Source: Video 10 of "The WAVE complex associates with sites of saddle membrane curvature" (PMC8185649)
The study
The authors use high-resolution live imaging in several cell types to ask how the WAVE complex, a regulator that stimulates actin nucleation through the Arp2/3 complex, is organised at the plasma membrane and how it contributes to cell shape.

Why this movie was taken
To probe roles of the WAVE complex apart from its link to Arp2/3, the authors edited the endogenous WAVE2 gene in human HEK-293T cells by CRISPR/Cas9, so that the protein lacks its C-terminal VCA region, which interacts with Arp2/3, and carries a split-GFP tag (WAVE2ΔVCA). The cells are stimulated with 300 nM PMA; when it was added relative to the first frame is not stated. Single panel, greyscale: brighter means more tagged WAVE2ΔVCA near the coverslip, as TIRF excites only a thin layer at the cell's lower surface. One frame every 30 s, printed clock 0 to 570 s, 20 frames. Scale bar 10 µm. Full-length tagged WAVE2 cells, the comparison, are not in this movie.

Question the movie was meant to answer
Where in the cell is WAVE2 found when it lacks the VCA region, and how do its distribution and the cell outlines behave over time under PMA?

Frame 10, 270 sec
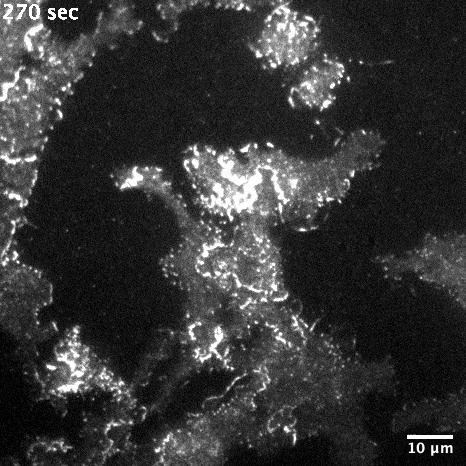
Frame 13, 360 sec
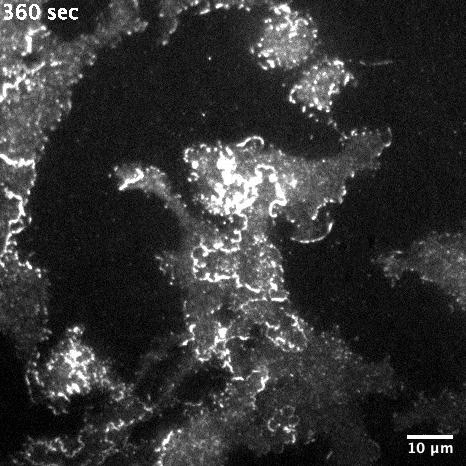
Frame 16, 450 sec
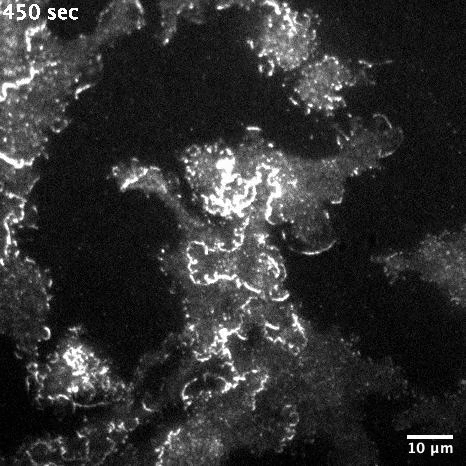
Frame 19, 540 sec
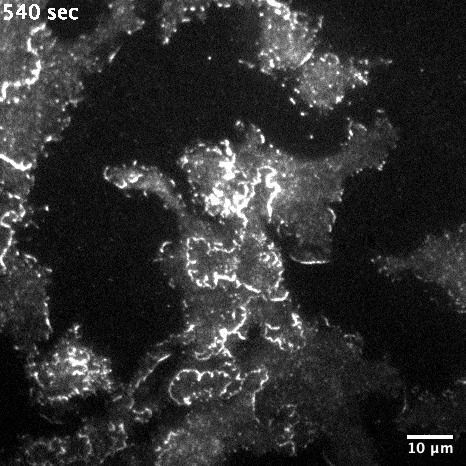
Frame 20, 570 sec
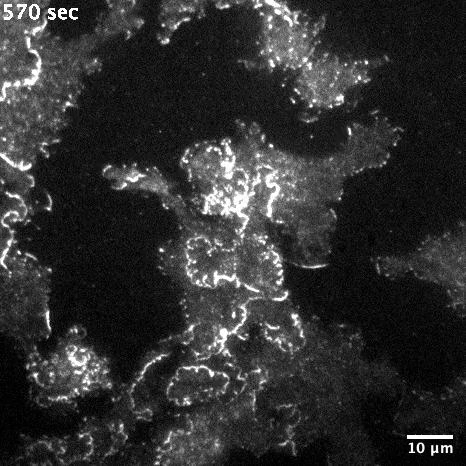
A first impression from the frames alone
A WAVE2ΔVCA line closes into an oval around newly TIRF-visible membrane. Seen: an arc over a dark gap becomes two scalloped curves by 480 s as the interior brightens, then a nearly closed oval that persists to 570 s. A sheet crawling into a gap should stay open at its root, where it joins the cell, so a closed outline is puzzling. Inference: it may be the footprint of an overlying cell or process coming down onto the coverslip and ringed by the complex, a sheet spreading beneath a neighbour with its root out of the TIRF layer, or a meeting line left where margins closed the gap. The rectangular outline in the central group could have a similar origin. A ring around a basal contact zone would be a different location from a free lamellipodial tip or a lateral junction.

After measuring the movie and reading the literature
An oval WAVE2 outline, probably an ordinary sheet
In one place in one movie, a line of shortened WAVE2 comes to outline an oval patch of membrane as a gap between human cells fills in; the outline can be read as the front of an ordinary crawling sheet plus a broken row of spots at its base, but its cause is untested.

The test that would settle this, two membrane colours with z-sections, cannot be run on a one-colour TIRF movie sampled every 30 s. What follows is one event in one movie.

The event is real. Below the central group, a cell-free gap shrinks from the start, and an early sheet enters it and recedes or fades by 300 s. Around 420 s WAVE2ΔVCA arcs appear; at 450 s they curve over a dim interior; at 480 s they form two lobes; from 510 s they bound an oval. Former gap pixels rise to about 36 grey levels above empty field by 480 s and stay near that level. Line covers 78-88% of directions, against 38-52% at the same place in frames 9-15. That score is not very specific, since 8% of random positions in these spotty cells match it. The upper half is continuous at the end (100%) and the lower half broken (63%), so the oval is nearly, not fully, closed.

The puzzle was that a crawling sheet should be open at its root. The two sides have different histories. The upper border is new and moves out at about 1.3 µm/min; the lower row shows no consistent motion, and 80% of its final bright pixels were bright at 420 s (39% by chance), though not at 360 s. One lamellipodium at a free edge reached similar coverage in two frames, with no neighbour over it, and its interior also brightened late. Closure is thus not proof of a footprint. This control is thin: of 3 readable edge sites, 1 was clearly closed, 1 loop-like and 1 open, and the clear one opened again sooner than the oval.

I favour, at about 55%, a two-lobed lamellipodium probably from the lower cell. Against it, the first upper arc lies at the upper cell's old margin and a dim band separates the oval from the lower cell. A process coming down from above, or a sheet under the neighbour, remains possible; the intensity test did not decide. A simple meeting line is less likely because the outline grows from 44 to 74 µm².

No other movie has these cells; similar outlines in 2 of 3 opened movies use other markers. The paper reports WAVE2ΔVCA at leading edges, and its Fig. S5 C crop omits the oval. WAVE at lamellipodia beneath neighbours is known. What is left as new is one candidate example without the VCA region, with overlap unproven.

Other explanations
1. An overlying cell or process comes down and is ringed (about 17%). For: arcs precede interior brightening, a dim band lies below, the outline persists. Against: the lower row predates the oval, expansion is one-sided, and lower coverage falls to 0.63 as the upper reaches 1.0.
2. A sheet under a neighbour with its root out of the TIRF layer (about 15%). For: the dim band; former-neighbour pixels (107) end at 43-49 grey levels against about 13 before and 31 in the former gap, near the sum of two layers. Against: those pixels include bright spikes, so this does not decide. Short underlap is also compatible with the best explanation.
3. A junction or meeting line (about 12%). For: the first arc is at the upper cell's margin. Against: a line marking a closing gap should collapse inward, but the oval grows. A moving junction is not excluded.
4. Drift, focus or display artefact (about 1%): no drift; the surrounding lower cell is steady at 36-45 grey levels during the event.

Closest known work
Nearest: PMC8185649 (source, passages opened): WAVE2ΔVCA at leading edges of sheets, and WAVE around closing tunnels. Same: line at a protruding margin. Differs: those holes shrink and this outline grows; no closed outline at a neighbour is described in what I read.
PMC8265563 (opened, review): cryptic lamellipodia of follower cells have WAVE and Arp2/3 at their edges, citing Ozawa et al. 2020, which I did not find or open. Differs: intact WAVE, epithelial sheets.
PMC8784505 (opened): two-colour mixed MDCK cells used to measure overlap, the test missing here; no WAVE localisation in the passages read.
PMC5738342 (opened): endothelial junction-associated lamellipodia overlap the neighbour's membrane. Differs: cell type and marker.
PMC10173786 (opened): WAVE-2 in junctional lamellipodia-like protrusions of MDCK cells, distinguished from basal cryptic lamellipodia.
Left as new: at most one unexplained example of a WAVE2ΔVCA outline growing at a cell-cell contact.

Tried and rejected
My first closure control (0.17-0.22 at one quiet interior spot) was too favourable and is replaced by 300 random positions. The claim that the lower border long predates the oval was narrowed to about 390-420 s. Gap area was dropped after 450 s. The contour fit failed in frames 15-16. A free-tip tracker at x 280 picked neighbouring cells and was replaced. Intensity addition for under versus over was inconclusive. In the free-edge survey 3 of 6 sites could not be read, mostly through display saturation. The central rectangle was inspected by eye only, so a shared origin is untested.

